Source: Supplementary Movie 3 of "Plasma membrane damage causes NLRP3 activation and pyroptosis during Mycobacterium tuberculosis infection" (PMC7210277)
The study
The authors infect human THP-1 macrophages with Mycobacterium tuberculosis (Mtb) and use live single-cell imaging to follow inflammasome activation and the fate of individual cells.

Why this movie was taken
It is one of three example movies of single cells from cultures exposed to Mtb; the supplement lists this cell as not infected. Confocal time-lapse. Green is ASC-GFP, an inflammasome adaptor protein that can gather into a bright speck when an inflammasome assembles. Blue would be Mtb expressing BFP. Magenta would be DRAQ7, a DNA dye in the medium that cannot cross an intact plasma membrane and stains nuclei once the membrane lets it in. A grey image lies under the colours, probably transmitted light (not stated). Single panel. The printed clock runs from 0.00 to 75.00 min; the methods give typical intervals of 30-45 s. Clock zero is not stated to be the time of infection. No scale is given for the movie.

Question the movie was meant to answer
What happens over time to this cell's shape, its ASC-GFP distribution and its DRAQ7 signal?

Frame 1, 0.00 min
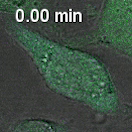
This THP-1 macrophage is at rest with its inflammasome machinery unassembled: ASC-GFP is spread through the whole cell body and into the tapering extension, with no single dominant speck. The nucleus does not stand out as a dark gap, so tagged ASC fills it too; earlier work placed ASC in the nucleus of resting macrophages and found expressed ASC diffuse through some cells [PMC2887861]. The few bright granules near the base of the extension and toward the opposite end look pale against dark partners, so they are probably refractile vesicles or lipid droplets rather than ASC.

Normally, a sensor such as NLRP3 detects danger, for example potassium loss through a damaged membrane, and nucleates ASC filaments that condense within minutes into one speck. The speck activates caspase-1, which matures IL-1β and cleaves gasdermin D; gasdermin pores can then lead to swelling, lysis and entry of DRAQ7.

The plasma membrane is still a barrier, since no nucleus is stained with DRAQ7, and the cell stays adherent, spindle-shaped and smooth-edged. No distinct BFP-expressing bacteria are evident, in keeping with its listing as uninfected. The experiment therefore asks whether a bystander in an Mtb-exposed culture keeps this state, or assembles a speck and dies, perhaps through signals or material from infected neighbours.

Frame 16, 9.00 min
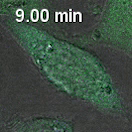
Over these nine minutes the macrophage keeps its inflammasome unassembled while its cytoskeleton goes on working. ASC-GFP stays dispersed at a steady level, with no speck drawing in the surrounding pool, and no nucleus takes up DRAQ7, so the plasma membrane still excludes the dye.

A neighbour at the edge of the field is infected: a small patch of BFP-expressing Mtb shows in it between about 1.5 and 4.5 min and then fades, probably by moving out of focus or out of view. The central cell shows no distinct BFP signal.

The granules at the base of the extension regroup and change brightness from moment to moment. The strongest one now is a white point beside a dark one, which supports the earlier reading of refractile vesicles or droplets: an ASC speck would normally persist and deplete the diffuse signal. Motors on microtubules probably shuffle these organelles, though drift through focus could add to the flicker. They stay at the two ends of a smooth central oval, probably the nucleus, which contains ASC-GFP too.

The cell also remodels its ends: the extension broadens, while the opposite, blunt end tapers to a point, mostly in the last few minutes. This looks like ordinary actin-driven spreading or early migration rather than the swelling expected in pyroptosis.

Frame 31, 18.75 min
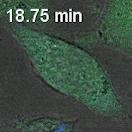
The macrophage still holds its inflammasome in the unassembled state: ASC-GFP stays dispersed through the nuclear region and both ends, with no lasting speck or loss of the diffuse pool, and the absence of DRAQ7 staining shows that the plasma membrane still excludes the dye.

Next door, the infected neighbour shows its bacteria again. BFP-expressing Mtb, briefly visible there in the first minutes, return faintly at about 16 min and form a clear elongated patch by 18.75 min. Coming and going within minutes fits bacteria moving through the focal plane or the edge of the field; growth would be far too slow. Infection nearby has not visibly triggered the central cell, which contains no distinct BFP signal.

Its perinuclear granules line up in a short row by 12–15 min, then scatter or fade, behaving like mobile vesicles. The far end narrows into a thin process around 13.5 min and later broadens again, consistent with reversible actin-driven protrusion. The smoother outline and fainter nuclear border could partly reflect focus.

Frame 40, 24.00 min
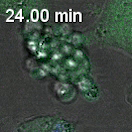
The macrophage abruptly enters a contractile, blebbing phase that looks like the execution stage of apoptosis. It stays spindle-shaped until 22.50 min, when its surface is only slightly mottled; by 23.25 min rounded blebs stud its edges, and by 24.00 min both ends have pulled in and blebs crowd the shrunken body.

In other cells, caspase-3 cleaves ROCK1, and the resulting actomyosin contraction squeezes cytoplasm through weak points in the cortex to inflate blebs. That probably happens here, although caspase activity is not measured. The commitment to die could have come well before this switch of about a minute.

ASC-GFP remains spread through the body and enters several blebs. The many bright spots are whitish and appear with the blebs, so they are probably blebs focusing light rather than a single ASC speck, though these could hide a small one. No DRAQ7-stained nucleus appears, so the membrane still excludes the dye, which argues against lytic pyroptosis so far. Still no distinct BFP signal lies within this cell.

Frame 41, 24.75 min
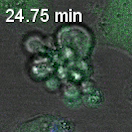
The dying macrophage moves from many small blebs to fewer, larger lobes within 45 s, as contraction redistributes its cytoplasm. A broad, smooth, rounded lobe now swells from the side where only small blebs stood before, several others bulge around it, and the centre between them narrows into a knot. Continued actomyosin squeezing probably drives cytosol outward wherever membrane has peeled off the cortex, and neighbouring blebs may merge. In other apoptotic cells such lobes can retract or pinch off as apoptotic bodies; these still look clustered, and none has clearly detached.

The large lobe could suggest pyroptotic ballooning, but it arises while the rest of the body constricts. ASC-GFP remains in it and in the other lobes, though dimmer: the signal per area is about a fifth lower than at 22.50 min, over a footprint about a quarter smaller, and the large lobe holds only about 60% of the resting level. The cell has probably rounded up out of the confocal plane; some loss of cytosol would look similar, but no DRAQ7-stained nucleus appears. The bright points shift with the lobes and stay whitish, giving no clear single speck. The membrane thus seems to remain a barrier despite violent deformation, which favours the apoptotic reading.

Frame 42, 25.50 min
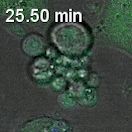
The dying macrophage is partitioning itself into rounded compartments, a step toward apoptotic bodies. Over 45 s the broad lobe rounds into a nearly complete sphere with a deep cleft at its base. A second lobe beside it also swells and smooths, while the shrunken centre becomes a cluster of small blebs. Contraction probably still presses cytosol into these lobes, where membrane tension rounds any surface no longer held by the cortex. The spheres still lie together, and in one focal plane a cleft cannot prove that a neck has been cut.

ASC-GFP stays diffuse in the spheres, so they still hold cytosol. The sharp point near the centre is white against a dark surround and new to this frame, so it is probably a refractile granule or a bleb edge rather than an ASC speck. No compartment stains with DRAQ7, so there is still no sign of lysis.

A small ASC-GFP-containing body appears just beyond the second lobe, in line with the tapering extension that pulled in a minute earlier. A faint strand of ASC-GFP marked that path at 24.75 min, so it is probably the stranded tip of the extension or a bleb on it rather than part of a neighbour.

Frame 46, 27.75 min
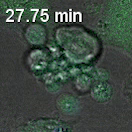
The dying macrophage keeps reshaping its lobes, and one now looks like a separate apoptotic body. The small ASC-GFP-filled sphere nearest the infected neighbour still touches the cluster at 27.00 min but is surrounded by clear medium at 27.75 min; its neck has probably been cut, though a thin or out-of-focus tether could remain.

The large lobe is not a fixed balloon: it is round at 26.25 min, looks two-part at 27.00 min, then becomes a broad oval. Residual actomyosin probably still squeezes and redistributes its contents, although overlapping lobes could create the two-part look.

ASC-GFP stays diffuse in the outer spheres, so they retain cytosol. The detached sphere's pale central point is too weak to call a speck, and its one-sided blue tint probably reflects movement between exposures rather than Mtb. DRAQ7 still stains nothing, favouring apoptosis over lysis.

The small body in the path of the old extension rounds up against an outer lobe by 26.25 min and can no longer be told apart from it at 27.00 min, as expected if it is an extension remnant or bleb of this cell being drawn in.

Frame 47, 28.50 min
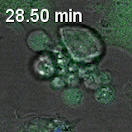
The dying macrophage pulls its outlying fragments inward while its large lobe changes from a smooth oval to an angular shape. The sphere described as separate at 27.75 min now sits back against the cluster, so it had probably kept a thin or out-of-focus tether, although passive drift could also return a free body. The sphere at the opposite end also moves closer, consistent with residual contraction drawing on connecting necks.

The large lobe's straight sides and pointed corner are not what internal pressure alone would produce. Local anchorage or a rebuilt actomyosin cortex is probably pulling on it, which argues against a passive pyroptotic balloon. Another lobe rounds up around coarse granules while the outer sphere near it looks nearly uniform, suggesting uneven partitioning of organelles.

ASC-GFP remains diffuse in the lobes; the bright points are whitish and rearrange again, so none is a convincing speck. DRAQ7 still stains no compartment. The infected neighbour now shows a thin, curved membrane fold along its near edge, possibly a ruffle, without contact with the dying cell.

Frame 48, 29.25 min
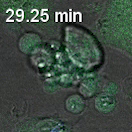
The dying macrophage is still mechanically active: its lobes exchange volume and position, so this is not yet a set of settled, sealed apoptotic bodies. The coarse-granule lobe loses its round, steep outline within 45 s and flattens into the central cluster, and its granules now lie scattered along that side. Its cytoplasm has probably been drawn back through a wide neck by residual actomyosin, although tilting or overlap with neighbouring lobes could look similar.

The large lobe loses most of its flat end and becomes a wedge, with a straight side facing the cluster and a curved free side. Continued reshaping supports cortical tension or anchorage over passive ballooning. The sphere nearest the infected neighbour moves outward again and is ringed by medium, so the inward pull proposed last time was not sustained; a slack tether or free drift both fit.

ASC-GFP remains diffuse in the spheres. Several whitish points with dark partners persist, best read as refractile granules, and no DRAQ7-stained nucleus appears, so lysis is still not evident.

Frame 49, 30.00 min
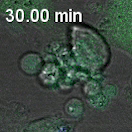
The dying macrophage still cycles its lobes between rounding and flattening, so its cortex probably remains contractile. The coarse-granule lobe, or a new one in its place, bulges again at the cluster's edge with granules packed inside, so the flattening at 29.25 min was not a final retraction. The smooth outer sphere beside it keeps its size but swings along the cluster's flank, as a body on a flexible neck, or only loosely adhering, would do.

The large lobe keeps its wedge shape and straight side for a second frame, favouring sustained tension or anchorage. Its sharp border with the cluster has faded, and ASC-GFP is stronger toward the cluster than along the pale free margin. Cytosol may be shifting inward through a broad connection, but a thinner margin, tilt or overlap could look the same.

The sphere nearest the infected neighbour stays isolated; its whitish, off-centre point sits within still-diffuse ASC-GFP, so a granule is likelier than a speck. No nucleus stains with DRAQ7, so lysis is still not evident.

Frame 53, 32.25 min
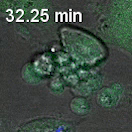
The dying macrophage keeps fragmenting: a pair of joined bodies, one packed with granules, moves off the far flank and is ringed by clear medium by 32.25 min. They still touch the cluster at 31.50 min, so their neck was probably cut or stretched thin within the last 45 s. The sphere that sat nearest the infected neighbour instead drifts back against the cluster, so an apparent gap alone does not prove abscission.

New blebs still inflate. A smooth lobe rounds out below the cluster at 31.50 min and then broadens, suggesting residual cortical contraction. The large lobe keeps its straight side while tilting and flattening, and ASC-GFP again reaches its formerly pale margin, so the inward shift of cytosol proposed at 30.00 min was temporary or due to tilt.

A small, ASC-GFP-poor bleb appears beside it, with an intense point at its base by 32.25 min; the point is white, so probably refractile rather than a speck. Still no nucleus stains with DRAQ7, so lysis is not evident.

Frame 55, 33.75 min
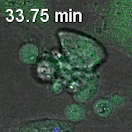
The dying macrophage keeps sorting its contents into unlike compartments. The granule-rich lobe rounds up into a steep-sided body that is mostly pale and granular with little ASC-GFP, whereas the outer sphere beside it is almost pure diffuse ASC-GFP. Contraction has probably crowded organelles into one lobe and squeezed cytosol into the other.

The outer sphere swings about its own diameter around the granular lobe by 33.00 min, keeping its size, then barely moves. That fits a flexible neck or loose adhesion better than renewed inflation. In the outlying pair, the waist narrows as the smaller body shifts outward, but they still touch, so complete separation is not shown. The sphere near the infected neighbour moves toward that cell's margin, without visible engulfment.

The large wedge persists, with ASC-GFP throughout. The bright point by the small bleb lasts all three frames, but its dark partner and the undiminished diffuse pool still favour a refractile granule. No nucleus stains with DRAQ7, so lysis is not evident.

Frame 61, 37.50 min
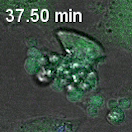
The dying macrophage enters a second round of fragmentation, in which bodies it has already budded off begin to divide. The sphere near the infected neighbour stays single until 35.25 min, looks two-part by 36.00 min and is two smaller joined bodies by 37.50 min. The outlying pair becomes a trio, with two smooth bodies beside the granular one, and the outer sphere on the opposite flank gives way to several smaller lobes in the last 45 s. Bodies that divide probably keep a working actomyosin cortex, though hidden neighbours rolling into view could contribute. The sphere also moves away from the infected cell, so engulfment there now looks less likely.

The main body breaks into many small blebs with coarse granules between them, while the wedge narrows but keeps its taut edges, probably still anchored. ASC-GFP remains diffuse in wedge and fragments; the many white points, including one lasting at the wedge's notch, suggest refractile structures rather than one speck. No DRAQ7 staining appears, so membranes seem to reseal as the cell fragments.

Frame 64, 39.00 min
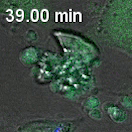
The dying macrophage lets some of its lobes coalesce, so its fragmentation is still partly reversible. On the outer flank, the smaller lobes become a two-part body at 38.25 min and one smooth sphere by 39.00 min. I read these earlier as a division, but they more likely shared cytosol through open necks, or simply overlapped. The little ASC-GFP-containing body just beyond them is not newly shed: it already stood apart in the path of the lost extension at 35–36 min, touches the lobes at 37.50 min and is ringed by clear medium again in both later frames. It could be a stranded piece of the extension; a fine tether to the cell may remain.

The granule-rich lobe swells at 38.25 min and then shrinks, so contraction probably still drives contents to and fro. The wedge keeps its taut edges. Its tip and rim look pale while ASC-GFP stays dense through its body, so the tip may be thin or lie outside the focal plane.

The pair near the infected neighbour persists. ASC-GFP shows no convincing speck, and no nucleus stains with DRAQ7, so there is still no sign of lysis.

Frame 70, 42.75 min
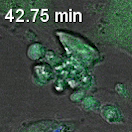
The dying macrophage lines up some of its fragments in a beaded row and its ASC-GFP grows brighter. A smooth ASC-GFP-containing lobe bulges again below the cluster at 39.75 min and is a distinct rounded body by 40.50 min, in line with the pair and the granular body beyond. At 39.75 and 40.50 min dim ASC-GFP and small pale beads bridge the gap before the granular body, which was empty at 39.00 min and is almost empty again at 41.25 min. These bodies were therefore probably held by fine tethers rather than cut free. In other work, dying THP-1 monocytes form much longer beaded apoptopodia as blebbing ends [PMC4490561]; this short row resembles one only loosely. The outermost smooth body stands clear of the granular one by 42.00 min.

On the opposite flank, the granule-rich lobe rounds up, then broadens from about 42 min as a smooth ASC-GFP-containing bulge replaces its small side bleb, probably as contraction drives cytosol in. The wedge narrows while its ASC-GFP rises by nearly half, to well above the resting level, as expected if lost volume concentrates cytosol or if the lobe settles into the focal plane. The rise is broad, not a speck, and no nucleus stains with DRAQ7, so the membranes appear to remain barriers.

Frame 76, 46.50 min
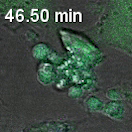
The dying macrophage has slowed its budding and is mainly re-sorting what it has already made. In the granule-rich lobe, granules gather at one pole from about 44 min while a smooth, ASC-GFP-containing dome fills the other; by 46.50 min the dome dominates and few granules remain in the cap. Cytosol has probably been squeezed past crowded organelles, although the lobe rolling over could look similar. The outer sphere keeps its short, ASC-GFP-containing stalk to the cluster, so it is probably still connected.

The beaded row breaks up: between 45.00 and 46.50 min a gap opens as the innermost bead settles against the cluster and the next moves toward the granular body. That body is drawn to a point around 43.50–44.25 min, then rounds, as if a tether or adhesion let go. The outermost smooth body comes back beside it, so its departure noted at 42.75 min was not final.

ASC-GFP stays diffuse without a convincing speck, and no nucleus stains with DRAQ7, so lysis is still not evident.

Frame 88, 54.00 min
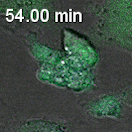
The dying macrophage stops budding and settles into a smoother, more continuous mass, so much of its fragmentation was not final. The innermost bead merges into the cluster by about 48 min. Clefts between the granule-rich lobe, the outer sphere and the centre then fill in by 50-52 min, and the sphere becomes a tapered lobe reaching the small flank body, which may have stayed tethered all along. The three bodies near the infected neighbour also coalesce into one irregular mass by about 50 min, probably through open necks or tight adhesion.

The drive for blebbing has faded, and blebs are taken back while the footprint of the main mass does not grow, so this is retraction and smoothing rather than spreading. Falling ATP is one possible reason. Apoptotic cells can pass from here to secondary necrosis, but reversible blebbing with partial recovery would look similar so far.

ASC-GFP is retained and concentrated: per area it is about a fifth above the resting level, and at the base of the wedge about twice it. That patch is broad and leaves the rest of the pool bright, unlike a speck, so shrinkage or a return to the focal plane is likelier. The few lasting points at the notch and centre are white, so still more likely refractile. No nucleus stains with DRAQ7.

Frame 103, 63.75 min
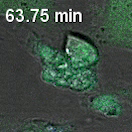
The dying macrophage is now nearly quiescent: in almost ten minutes it makes no clear new large bleb, with only slow retraction at its margins. The force behind blebbing has faded, whether from falling ATP or the end of the execution phase, but the continuing retraction means that some tension remains. The tapered flank lobe changes most. Its tip gradually becomes pale from about 60 min, while ASC-GFP remains dense toward its base and a faint membrane outline stays outside. Cytosol has probably drained inward, leaving a thin, collapsed process; local leakage is less likely, because the adjoining lobe keeps its ASC-GFP.

The wedge shortens and its pointed tip becomes blunter, as if its anchorage were yielding. The mass near the infected neighbour rounds into a smoother oval with a dark pocket, perhaps a vacuole or fold. BFP-expressing Mtb reappear in that neighbour from about 59 to 63 min, probably through movement or focus.

The central white point becomes an elongated streak, unlike a compact ASC speck, and diffuse ASC-GFP persists. No nucleus stains with DRAQ7, so secondary necrosis is not evident.

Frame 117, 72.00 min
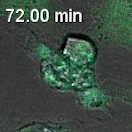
The dying macrophage reels in its outlying body, so it still holds tension. The ASC-GFP-filled mass near the infected neighbour creeps inward only slightly until 69.00 min, then jumps to abut the cluster within the single interval to 69.75 min, trailing a thin fibre on its far side, and hardly moves afterwards. It also becomes more compact, its footprint falling by about a third. A sudden jump after slow creep looks like release of an outer adhesion followed by recoil along a hidden tether, either elastic or from residual actomyosin; contact alone does not prove refusion.

The wedge also shortens and its pointed tip becomes a blunt, flat end, consistent with yielding anchorage. From about 67 min the central mass coarsens, with dark pockets between bright patches. The pattern lies in the transmitted light, while ASC-GFP keeps its even texture there, so granules and lobes are probably regrouping or rounding up rather than vacuoles pushing cytosol aside; focus could contribute.

ASC-GFP remains in every large compartment. A point near the lower cleft, clearest from 69 min, is white, so more likely refractile than a speck. DRAQ7 still stains no nucleus, so lysis is not evident.

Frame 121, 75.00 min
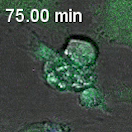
The dying macrophage ends the movie still holding its cytosol, with only local reshaping. The body facing the infected neighbour rounds into a smooth sphere against the cluster by about 74 min, while an ASC-GFP-containing tail stays stretched outward. Residual tension probably pulls on a remaining outer attachment, so the adhesion release I proposed at 72.00 min was at most partial. Its dark pocket fades as it rounds, favouring a fold over a stable vacuole.

The central mass stays coarse, and its bright patches regroup along the lower rim. The point near the lower cleft gives way to streaks by 75.00 min, unlike a lasting ASC speck. BFP-expressing Mtb show again only in the neighbour.

Over the whole movie, the cell blebs abruptly and partly fragments while ASC-GFP stays dispersed and no nucleus stains with DRAQ7. This fits an apoptosis-like death without a visible inflammasome or lysis, although caspase activity and later lysis remain untested here.

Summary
A macrophage can die by lysis, when ASC condenses into a speck, caspase-1 cleaves gasdermin D and pores open the membrane, or by apoptosis, when contraction fragments the cell and the membrane stays closed. This cell follows a course resembling the second, as its authors list it. It stays adherent and spindle-shaped with dispersed ASC-GFP until 22.50 min, then blebs and shrinks by 23.25-24.00 min, probably through caspase-activated ROCK1 and actomyosin, as shown in other cells [PMC8087448]. Blebs give way to larger lobes by 25.50 min, which shuttle cytosol and granules until about 46 min. Some bodies look separate, and a beaded row forms around 40-43 min, but several rejoin the cluster. From 46.50 to 54.00 min the clefts fill and the mass quietens. Tension persists: an outlying body creeps, then jumps inward to the cluster between 69.00 and 69.75 min, and the large wedge-shaped lobe becomes blunt. The compartments still hold ASC-GFP at 75.00 min, so the cell has not visibly emptied. The cause of death is not shown.

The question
The cell changes from a smooth spindle to a blebbing, lobed cluster (0.00, 23.25-25.50, 32.25 and 42.75 min), then to a more compact mass with a few lobes (75.00 min). ASC-GFP is redistributed into these lobes. Its in-focus level per area falls by about a quarter as the cell rounds up (25-31 min), then climbs from about 33 min to about a fifth above rest by 54 min. No compact speck forms; the bright points are mostly whitish, so probably refractile. No nucleus stains with DRAQ7 through 75.00 min.

The movie answers clearly for shape and for the absence of DRAQ7 staining, within its 75 minutes. For ASC it answers well for a normal speck: in the study's pyroptosis movie, one compact speck appears within a frame or two, outshines the diffuse pool many-fold and empties it, and DRAQ7 then stains the nucleus. Nothing like this happens here, though a very small or out-of-plane speck cannot be excluded. No cell in view becomes DRAQ7-positive, so only that sister movie confirms the dye.

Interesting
First, ASC-GFP dims as the cell rounds up, then returns: the in-focus total falls by about 40% and is back at its starting level by 45-54 min. A leak could not reverse, so most of the protein probably left the focal plane and came back, and lost volume may add to the concentration in the wedge. Confidence is moderate; volume imaging with a second cytosolic marker would test it. The wedge itself keeps taut sides for over 40 min, perhaps through a substrate anchor or rebuilt cortex; ROCK inhibition after blebbing starts would tell.

Second, fragmentation is partly reversible: bodies ringed by medium return, and lobes coalesce by 54.00 min. Fine tethers or open necks probably persist; dim ASC-GFP briefly bridges one gap at 39.75-40.50 min. Confidence is moderate, since overlap can mimic fusion. Photobleaching ASC-GFP in one lobe would show whether cytosol is shared. In other work, stressed neuronal cells recovered from profound blebbing once the stress was removed [PMC10329692], so longer imaging is needed to exclude recovery here.

Third, this cell dies while a neighbour with BFP-expressing Mtb stays unfragmented. Diffusible factors or bacterial material from infected cells might kill bystanders, but one cell cannot exclude spontaneous death or missed infection. Relating death rates to distance from infected cells, with unexposed controls, transferred sterile supernatant, caspase-3 reporters and caspase inhibitors, would test this and the type of death.

